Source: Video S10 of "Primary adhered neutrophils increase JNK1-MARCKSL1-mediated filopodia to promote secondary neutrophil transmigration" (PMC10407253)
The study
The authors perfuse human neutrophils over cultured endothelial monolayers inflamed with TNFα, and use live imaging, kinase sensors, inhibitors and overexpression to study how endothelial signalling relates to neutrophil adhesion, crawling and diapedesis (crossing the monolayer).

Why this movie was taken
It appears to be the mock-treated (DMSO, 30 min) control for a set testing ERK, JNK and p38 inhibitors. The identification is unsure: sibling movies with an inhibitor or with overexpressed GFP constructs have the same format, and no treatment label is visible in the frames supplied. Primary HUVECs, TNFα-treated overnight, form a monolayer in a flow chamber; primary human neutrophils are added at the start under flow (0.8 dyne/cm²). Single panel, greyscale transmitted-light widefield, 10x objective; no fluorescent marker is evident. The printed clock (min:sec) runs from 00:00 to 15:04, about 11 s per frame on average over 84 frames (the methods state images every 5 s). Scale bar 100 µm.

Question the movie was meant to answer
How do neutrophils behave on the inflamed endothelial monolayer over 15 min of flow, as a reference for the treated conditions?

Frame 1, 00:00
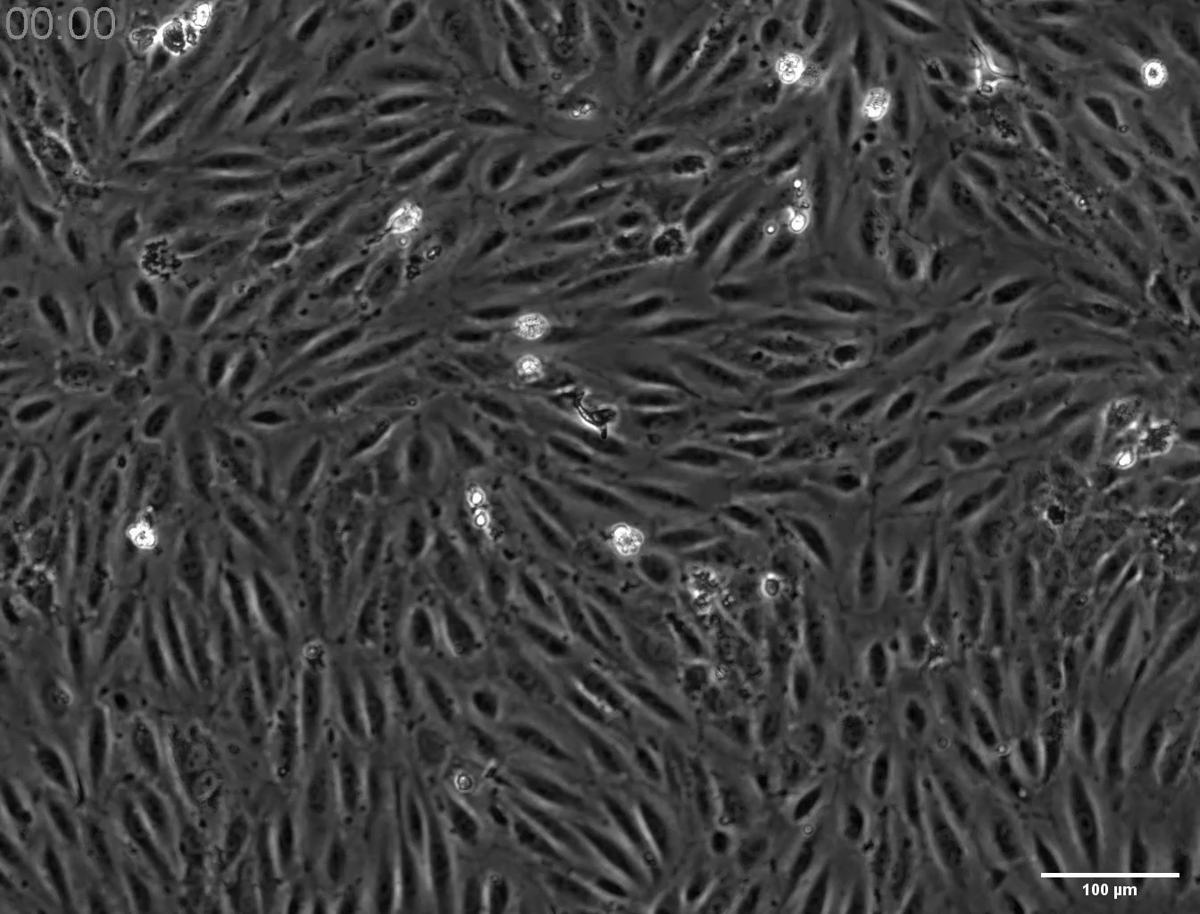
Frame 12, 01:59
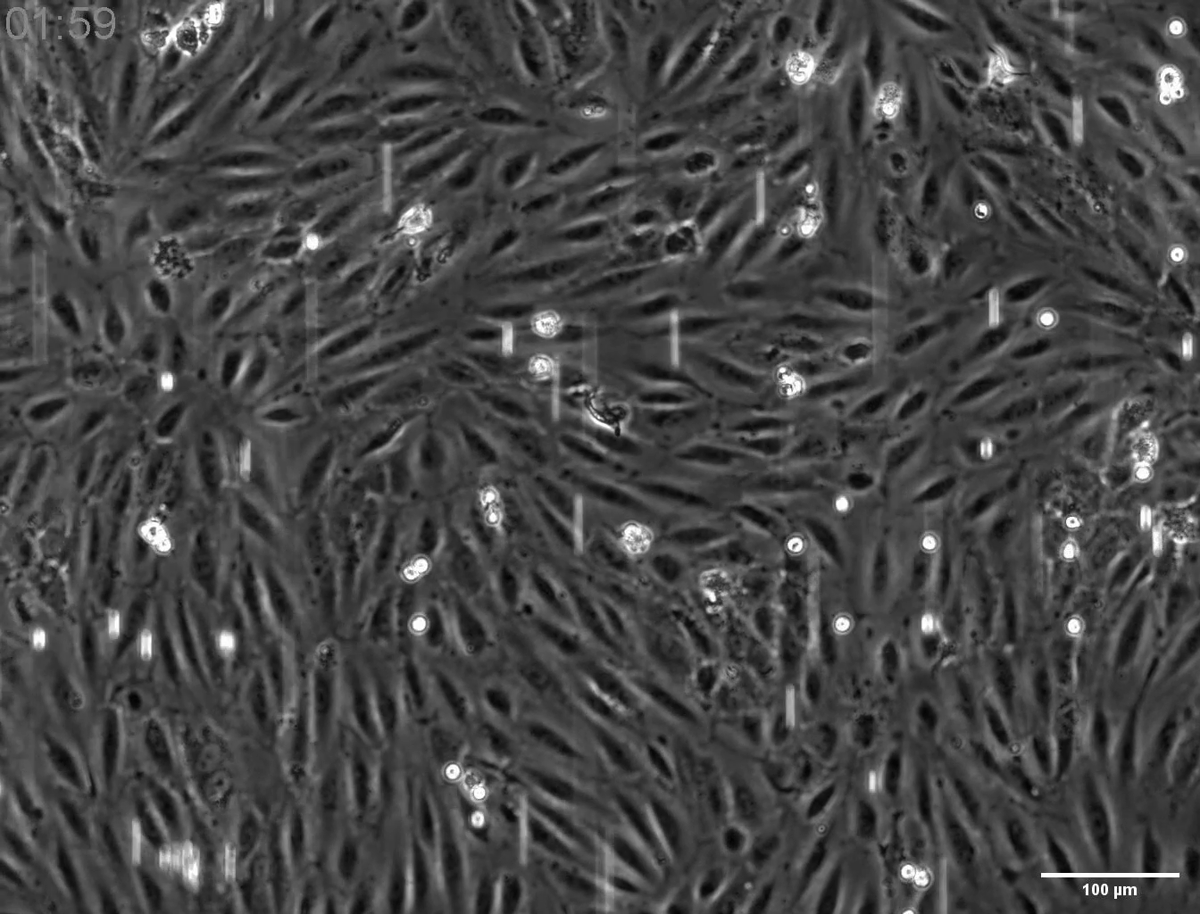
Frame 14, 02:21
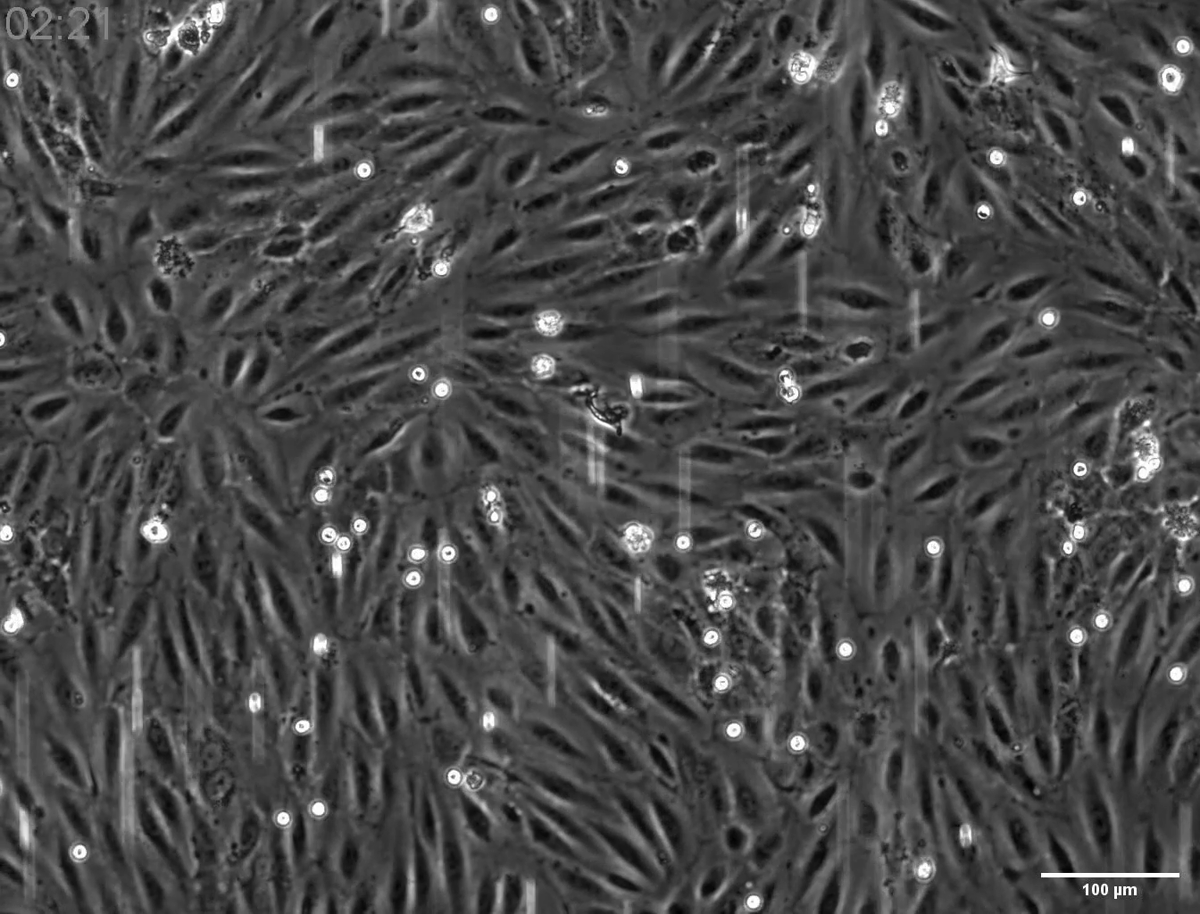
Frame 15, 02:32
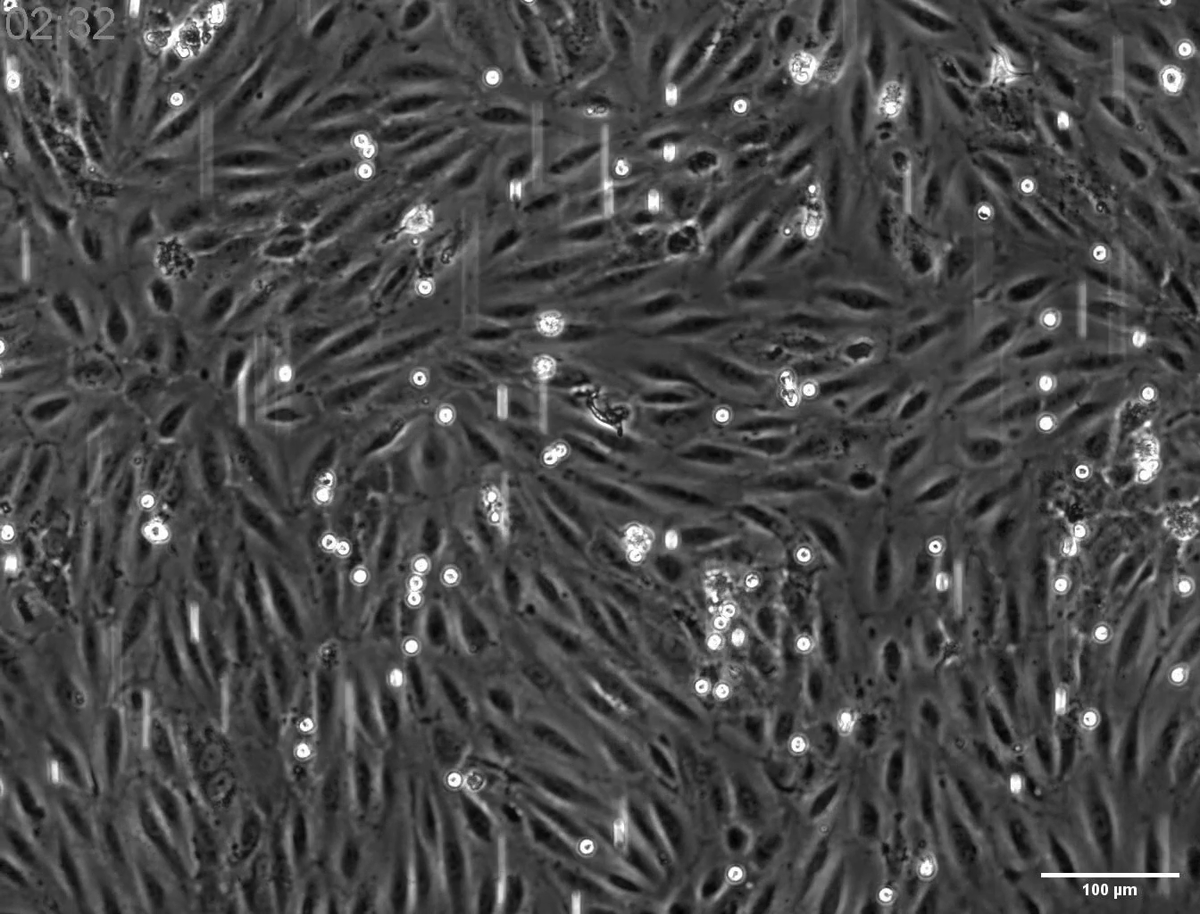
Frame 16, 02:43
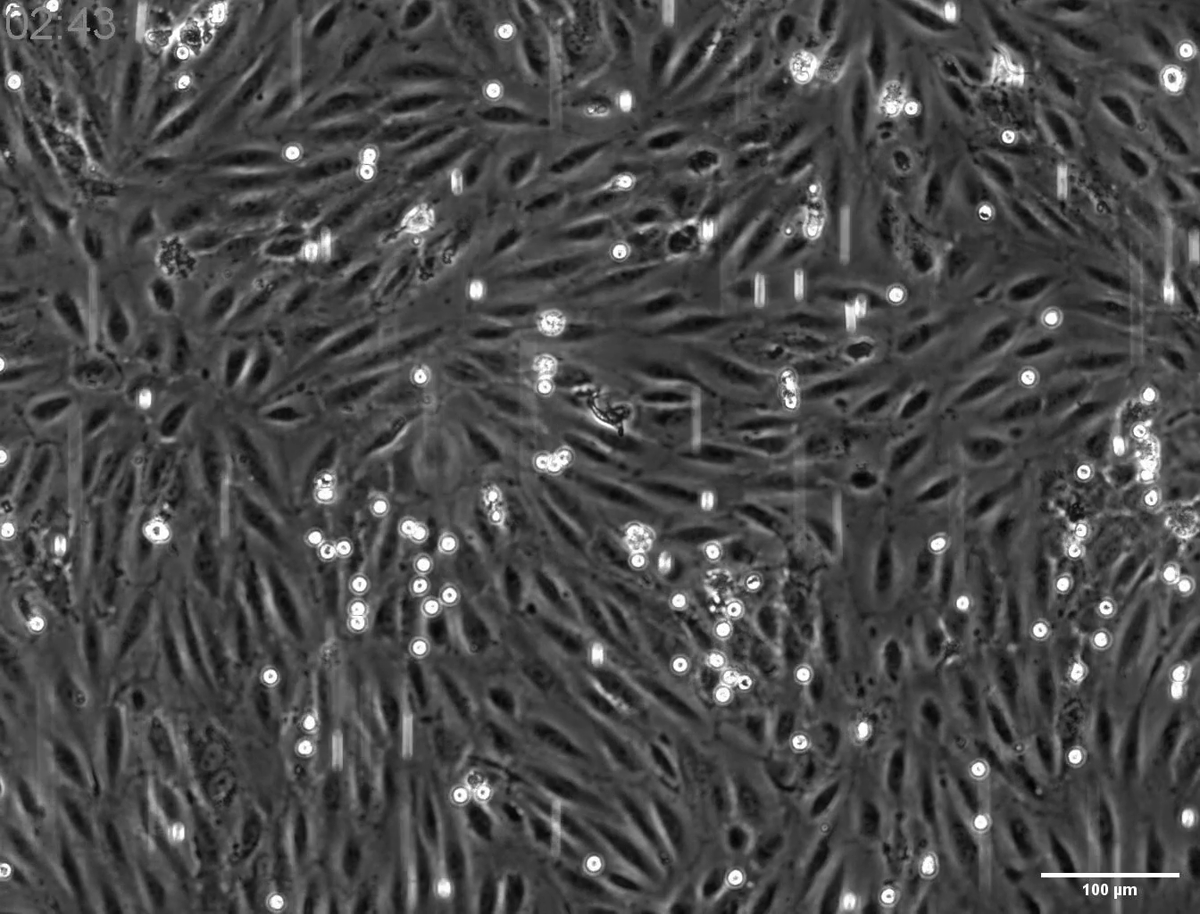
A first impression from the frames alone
Exit sites may be marked in advance by flat, granular endothelial cells, not by the bright rounded remnants. Seen: before any neutrophil arrives, some flat endothelial cells look dark and granular. From about frame 29 onward, several of these same neighbourhoods develop bright-edged networks and dark, lobed bodies. The earlier distance comparison used granular remnants as a whole and found no enrichment at the last frame, so it may have missed this flat class, and cells may have crawled since crossing. Inference: these could be stressed or senescent cells with weak junctions or more adhesion molecules, making the sheet a mosaic of permissive and resistant patches. Some crossings occur elsewhere, so this would be a bias and not a requirement. The comparison here is by eye.

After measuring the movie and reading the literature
No clear sign grainy cells mark exits
Flat, grainy patches are visible in the blood-vessel cell sheet before white blood cells arrive, but once the places where these cells land are accounted for, one film shows no clear extra crossing there and four sibling films show none, although a weak bias cannot be excluded.

Do grainy endothelial cells, visible before neutrophils arrive, mark where neutrophils will leave? The tests that would settle cause, imaging VE-cadherin, ICAM-1 or senescence markers before perfusion, cannot be run here. The patches were not scored blind, and the siblings were not scored for first conversions.

The patches are real. In frames 1-8 flat, dark-speckled areas stand out among smooth spindle cells, and similar ground occurs in four sibling movies. Some, notably below the central remnant, later carry bright-edged networks and dark bodies. Others do not: 5 of 18 hand-marked patches had a cleaned early crossing site within 35 px, and the upper-middle patch already held its dark clump in frame 1.

After drift correction I mapped granularity from frames 1-7 alone; the map separates most granular from smooth places. Crossing sites were marked by eye, because two automatic detectors failed; 4 of 40 early marks were dropped on inspection.

Against random positions, the early sites lie on grainier ground (rank 0.619, p=0.017) and nearer to patches (p=0.008). Against positions matched to capture density, the map shows no significant enrichment in any of three site sets (p=0.16-0.47). Two measurements lean the other way: patches hit (p=0.037, uncorrected) and distance (p=0.07). In four other movies, 0 of 4 show crossing enriched on grainy ground, though three rely on last-frame positions and dark bodies may be missed on grainy ground. Power is limited: a two-fold bias would be detected 40% of the time, a four-fold bias 92%. A strong gate is unlikely in this movie; a weak one is not excluded.

The commoner reading is that neutrophils land unevenly and cross near where they landed. Capture density is high at crossing sites in 6 of 8 site sets, but not in mmc12 or the last frame of mmc15. Captured cells lie on above-average granular ground in 5 of 5 movies, yet shifting positions along the flow leaves only 7 of 15 movie-frames at p≤0.05. Senescence, weak junctions and extra adhesion molecules are all untested.

The source paper's Figure 4 (this experiment) and Figure 1 give adhesion, crossing efficacy and second-wave proximity, with no granular class in what I read; supplementary figure pages were not viewed. The nearest paper opened, PMC9827561, already shows clustered exits and a preference for ICAM-1-high cells. What is left as new is a modest lead: phase granularity as a weak hint of capture-prone ground.

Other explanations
1. Granular cells are permissive exit gates (first reader). For: raw closeness in the main movie and the patch-hit test. Against: 0 of 3 capture-matched map tests, 0 of 4 other movies; mmc12 (0.473 vs 0.558) and mmc15 frame 30 (0.400 vs 0.523) lean the other way. About 15% for a bias of 2-fold or more; weaker biases are untested.
2. Visual coincidence and pre-existing dark structures. The upper-middle patch holds its dark clump in frame 1, and several marked sites had no clear conversion. Certainly contributes.
3. Subendothelial crawling hides an early bias in last-frame maps. Possible for mmc12-14; the early main and frame-30 mmc15 sites do not beat capture matching on the map.
4. Clustering by ICAM-1-high cells or earlier neutrophils, published by this group. Compatible; not testable without a marker.

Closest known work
PMC9827561 (opened; passages read), the nearest: same group, HUVEC, TNFα, flow; diapedesis sites cluster versus random spots, and adhesion leading to crossing prefers ICAM-1-high cells. Same: an endothelial mosaic acting at adhesion. Differs: fluorescent ICAM-1, not phase granularity. Left as new: only the weak association of phase granularity with capture.
PMC10407253 (opened): second wave near first wave; no morphology marker.
PMC10503216 (opened): ICAM-2 loss alters hotspot finding; sites marked on phase-contrast films, no granularity test seen.
PMC8437435 (opened): asymmetric junctional protrusions as exit sites; subcellular.
PMC8459396 (search opening only): endothelial autophagy restrains neutrophil crossing.
Searches for granular, apoptotic/damaged or senescent endothelium as exit marker returned no matching report.

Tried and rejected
Automatic dark-body detector and texture-gain detector: picked nuclei and missed obvious crossed cells; replaced by by-eye marks.
Bright-edge and texture maps: no significant enrichment at crossing sites (lowest p=0.066).
Distance to remnants: no enrichment.
Map smoothing 6-25 px: crossing ranks 0.53-0.59.
Limits: one reader, not blind; dropping 4 sites and widening the margin moved the early rank from 0.548 to 0.619; several tests, uncorrected.

